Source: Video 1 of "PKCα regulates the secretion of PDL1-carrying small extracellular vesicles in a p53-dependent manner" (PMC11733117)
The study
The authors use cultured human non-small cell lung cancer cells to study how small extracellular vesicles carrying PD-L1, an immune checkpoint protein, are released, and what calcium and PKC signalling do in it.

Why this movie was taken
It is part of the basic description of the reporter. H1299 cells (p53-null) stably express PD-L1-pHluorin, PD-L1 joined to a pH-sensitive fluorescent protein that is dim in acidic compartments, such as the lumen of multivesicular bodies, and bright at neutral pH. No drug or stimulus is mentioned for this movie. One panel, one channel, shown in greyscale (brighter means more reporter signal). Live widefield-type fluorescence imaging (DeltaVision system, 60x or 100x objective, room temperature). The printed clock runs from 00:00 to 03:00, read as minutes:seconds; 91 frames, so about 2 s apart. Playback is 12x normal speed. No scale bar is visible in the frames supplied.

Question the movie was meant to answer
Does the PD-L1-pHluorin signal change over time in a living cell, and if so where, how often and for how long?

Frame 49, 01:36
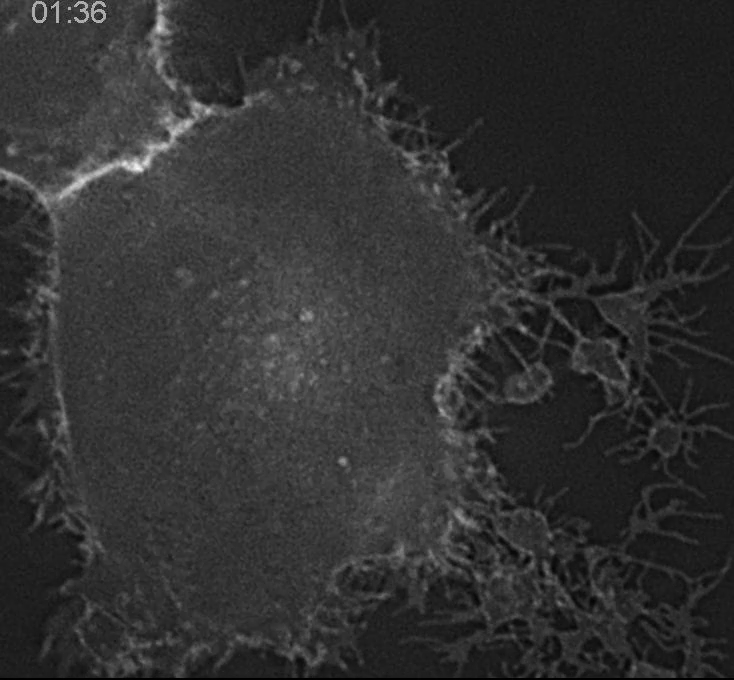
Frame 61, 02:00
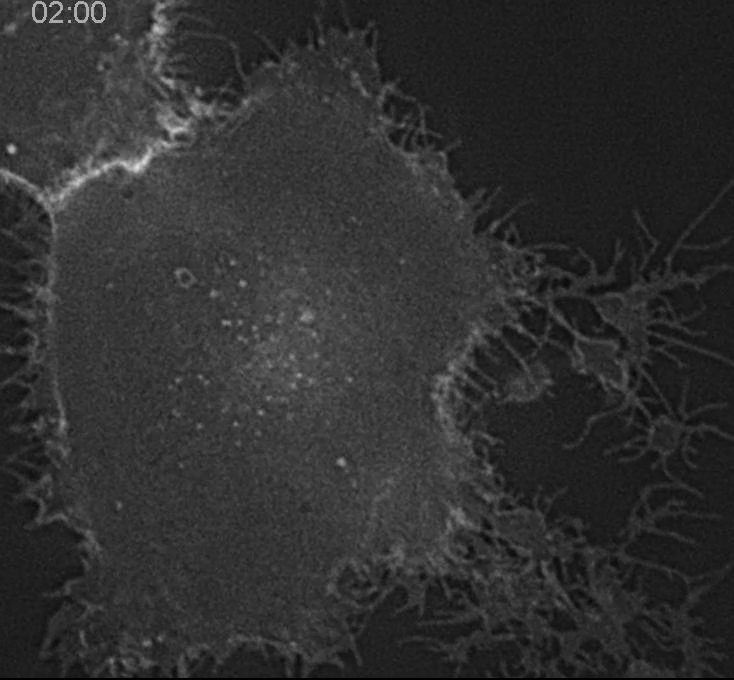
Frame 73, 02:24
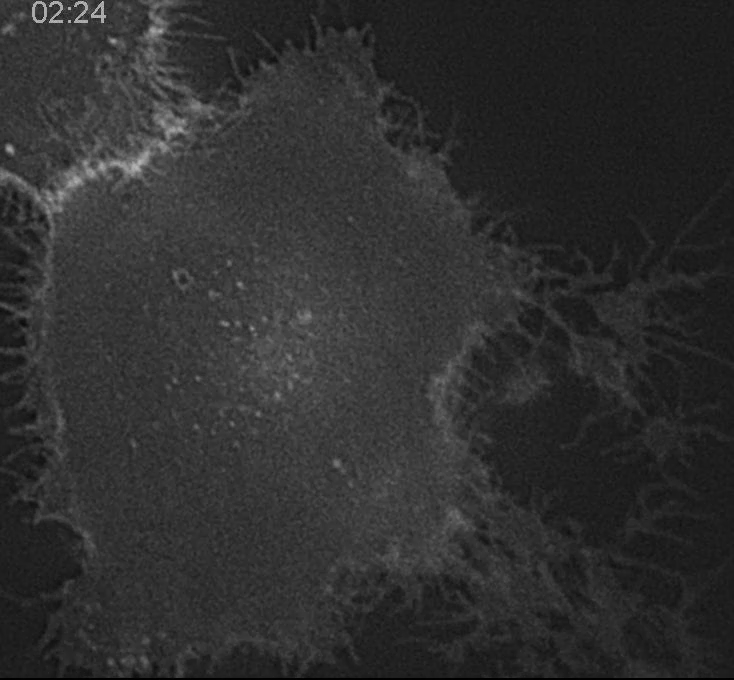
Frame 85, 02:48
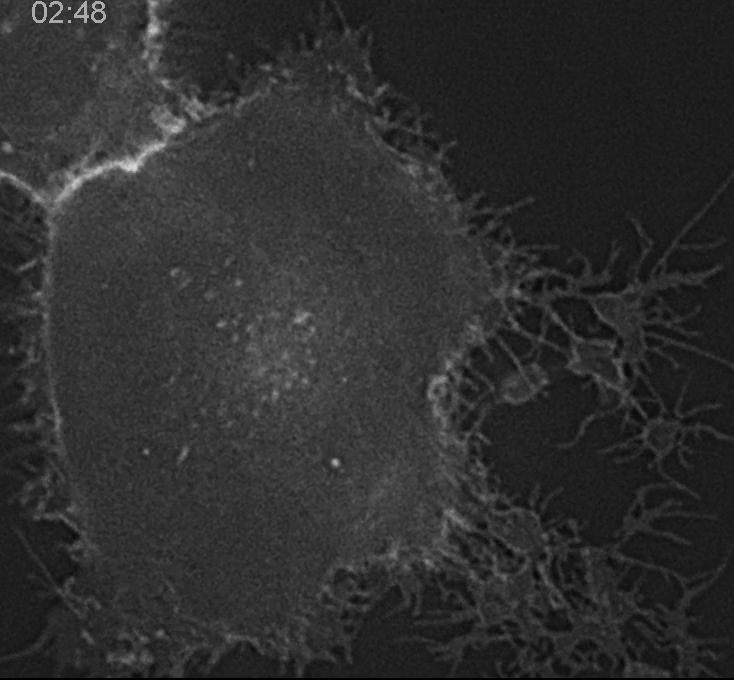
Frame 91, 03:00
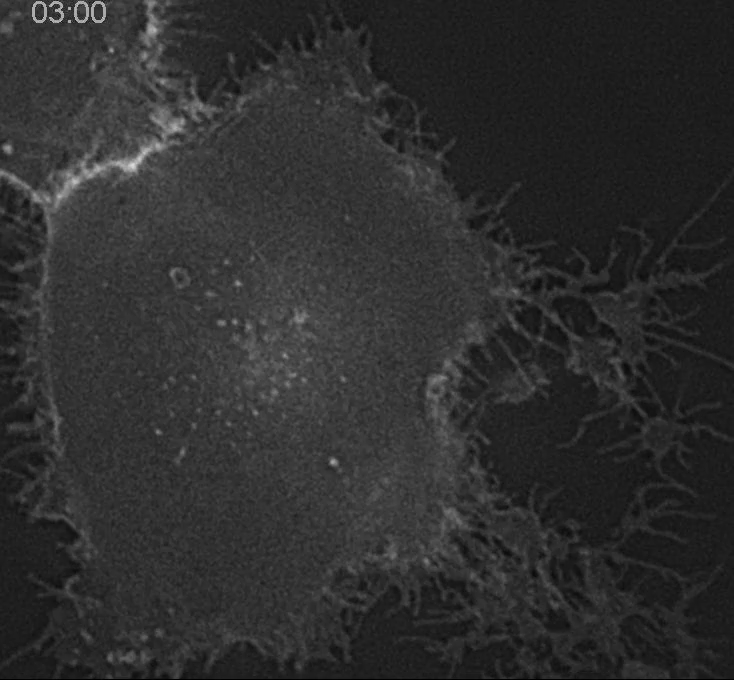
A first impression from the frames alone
A rod-like PD-L1 structure lights up in one step, stays in place and shortens. Seen: the rod is absent at 02:34, present at 02:36-02:38, keeps its site to 03:00 (at least 24 s) and shortens. It stays visible when the focal plane drops and the rimmed compartment fades, so it probably lies low in the cell. Established: pHluorin brightens when an acidic lumen opens to neutral medium. Inference: a tubule or elongated MVB opened and then collapsed or drained into the surface membrane, leaving a lasting patch. Sudden onset plus shortening is more informative than a simple round flash. A basal neutral tubule entering focus remains possible.

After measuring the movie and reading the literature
Rod-shaped PD-L1 structure lights up, then shortens
In one cell in each of two movies of lung cancer cells, a single rod-shaped structure carrying PD-L1 becomes bright within 2 seconds, stays where it is and shortens (in one of them to a round spot), which would fit a tube-like carrier opening to the outside, although the opening itself was not tested.

What is untested comes first. Nothing here shows that the rod was acidic before it lit, that it opened to the medium, or what organelle it is; those need a second tag and an acid wash. The one population check available, running the movies backwards, did not show that rods appear more often than they vanish. The case rests on two events in two cells.

The reader's rod itself is real. The PD-L1 tag glows once its compartment is no longer acidic. At 02:36 a rod about 30 pixels (roughly 3 um) long appears in one 2-second step where only a near-noise speck lay before. Focus is steady, and the only neighbouring spot that changed place is a known mobile dot. The rod keeps its place to the end. When the plane shifts at frame 86 the vesicle cluster blurs, while the rod and the flat basal network remain, so it probably lies near the lower membrane. It shortens by about a third, mostly within 10-16 s, then levels off and slightly re-extends. Its total signal stays flat meanwhile and its peak brightens: condensation, not the draining the reader proposed.

In Video 2, a second PD-L1 cell, a brighter rod appears in one step at frame 80. One end stays nearly fixed, the other retracts, and within 14 s it is close to round. Here a local source is less cleanly excluded: dim spots sat at the site and one brighter spot 36 pixels away went unmatched. Single CD63, CD81 and CD9 movies gave no clean example, which says little.

I think an elongated acidic carrier opening and contracting is likeliest (about 60%). A neutral tubule swinging into view and tilting upright is the main rival (about 23%); a basal membrane fold is another, and one such fold exists in Video 2, though it fades gradually without shortening.

The paper describes sudden bursts and shows round ones. Fig. 1d uses this cell near the movie's end: the rod is visible but unmarked. Figs 3, 4 and S1 show fusions only as dots.

The nearest papers opened are on Weibel-Palade bodies, endothelial rods that collapse on fusion, often from one tip, though collapse can take under 200 ms. What is left as new is narrow: two PD-L1 rods in H1299 cells that shorten slowly. It is a new case of a known kind, worth one decisive acid-wash experiment.

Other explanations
1) Already-neutral tubule entering the plane from another depth or at speed: about 23%. For: small mobile rods exist in Video 2; dots move up to about 20 px per frame in Video 1; Video 2 has unmatched spots at onset; a tubule tilting upright could mimic shortening with conserved flux. Against: full-length onset in one frame, immediate arrest, unchanged focus, no lost source in Video 1, 2 of 2 rods shorten. No well-focused basal view of the Video 1 site exists in the 10 s before onset, so depth entry is not excluded. 2) Fold, ridge or microvillus of the basal membrane: about 9%. For: a basal rod near filopodia in Video 2 (x~280, y~305) was the one long hit in the time-reversed control. Against: it fades over several frames and does not shorten. 3) Several round carriers fusing in a row: about 5%; continuous from the first frame, but not resolved optically. 4) Artefact or settling particle: about 3%; present for 13 consecutive frames at 10-17 sd with neighbours unchanged, and seen in a second movie.

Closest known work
Nearest: PMC9167223 (opened by keyword): rod-shaped Weibel-Palade bodies of endothelial cells fuse mostly at one tip; the distal part can stay elongated for a few seconds before collapsing into the fusion spot; under 5% are lateral with an oblong spot. Same: rod, sudden event, one-ended collapse (Video 2). Differs: endothelial, VWF, histamine-stimulated. PMC4169479 (opened by keyword): EGFP-CD63 Weibel-Palade bodies (mean 1.56 um) collapse from rod to spheroid 30-200 ms after the pore opens, with CD63 retained. Differs: much faster, no pH reporter. PMC5839777 (opened by keyword): CD63-pHluorin MVB-PM fusion correlated with EM; no elongated event in the passages returned. PMC7190671 (opened by keyword): pHluorin-CD63 reporter; none returned. PMC4217495 (abstract only): persistent receptor clustering after exocytosis; shape not tested. PMC8445322 (abstract only): retrofusion in MVBs. Left as new: two rods seen with a PD-L1 pH reporter in H1299 cells, with slow (10-16 s) shortening.

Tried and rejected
Results against or neutral: time-reversed control (length >18 px, ratio >2.2): main forward 1 of 12 versus reversed 0 of 6; Video 2 forward 1 of 103 versus reversed 1 of 72, so counts do not show enrichment. The reversed hit is the basal fold of a check. Lost-source test: Video 1 clean apart from the mobile dot; Video 2 has five unmatched spots at onset (13.1, 7.3, 5.8, 5.7, 5.3 sd), but the preceding step had five too (5.3-8.1 sd), so this is mostly ordinary motion; the 13.1-sd spot is unexplained. My earlier by-eye statement that no neighbour vanished in Video 2 is withdrawn. Focus as cause of onset: rejected, metrics flat in both movies. Draining: flux flat in Video 1; the Video 2 fall 13668 -> about 6000 is unusable because of clipping. Other candidate panels in a check (a splitting dot in Video 2, pre-existing structures in Videos 4 and 5, crowded reticulum in Video 3) were rejected by eye. The detector recovers many round onsets and both rods.

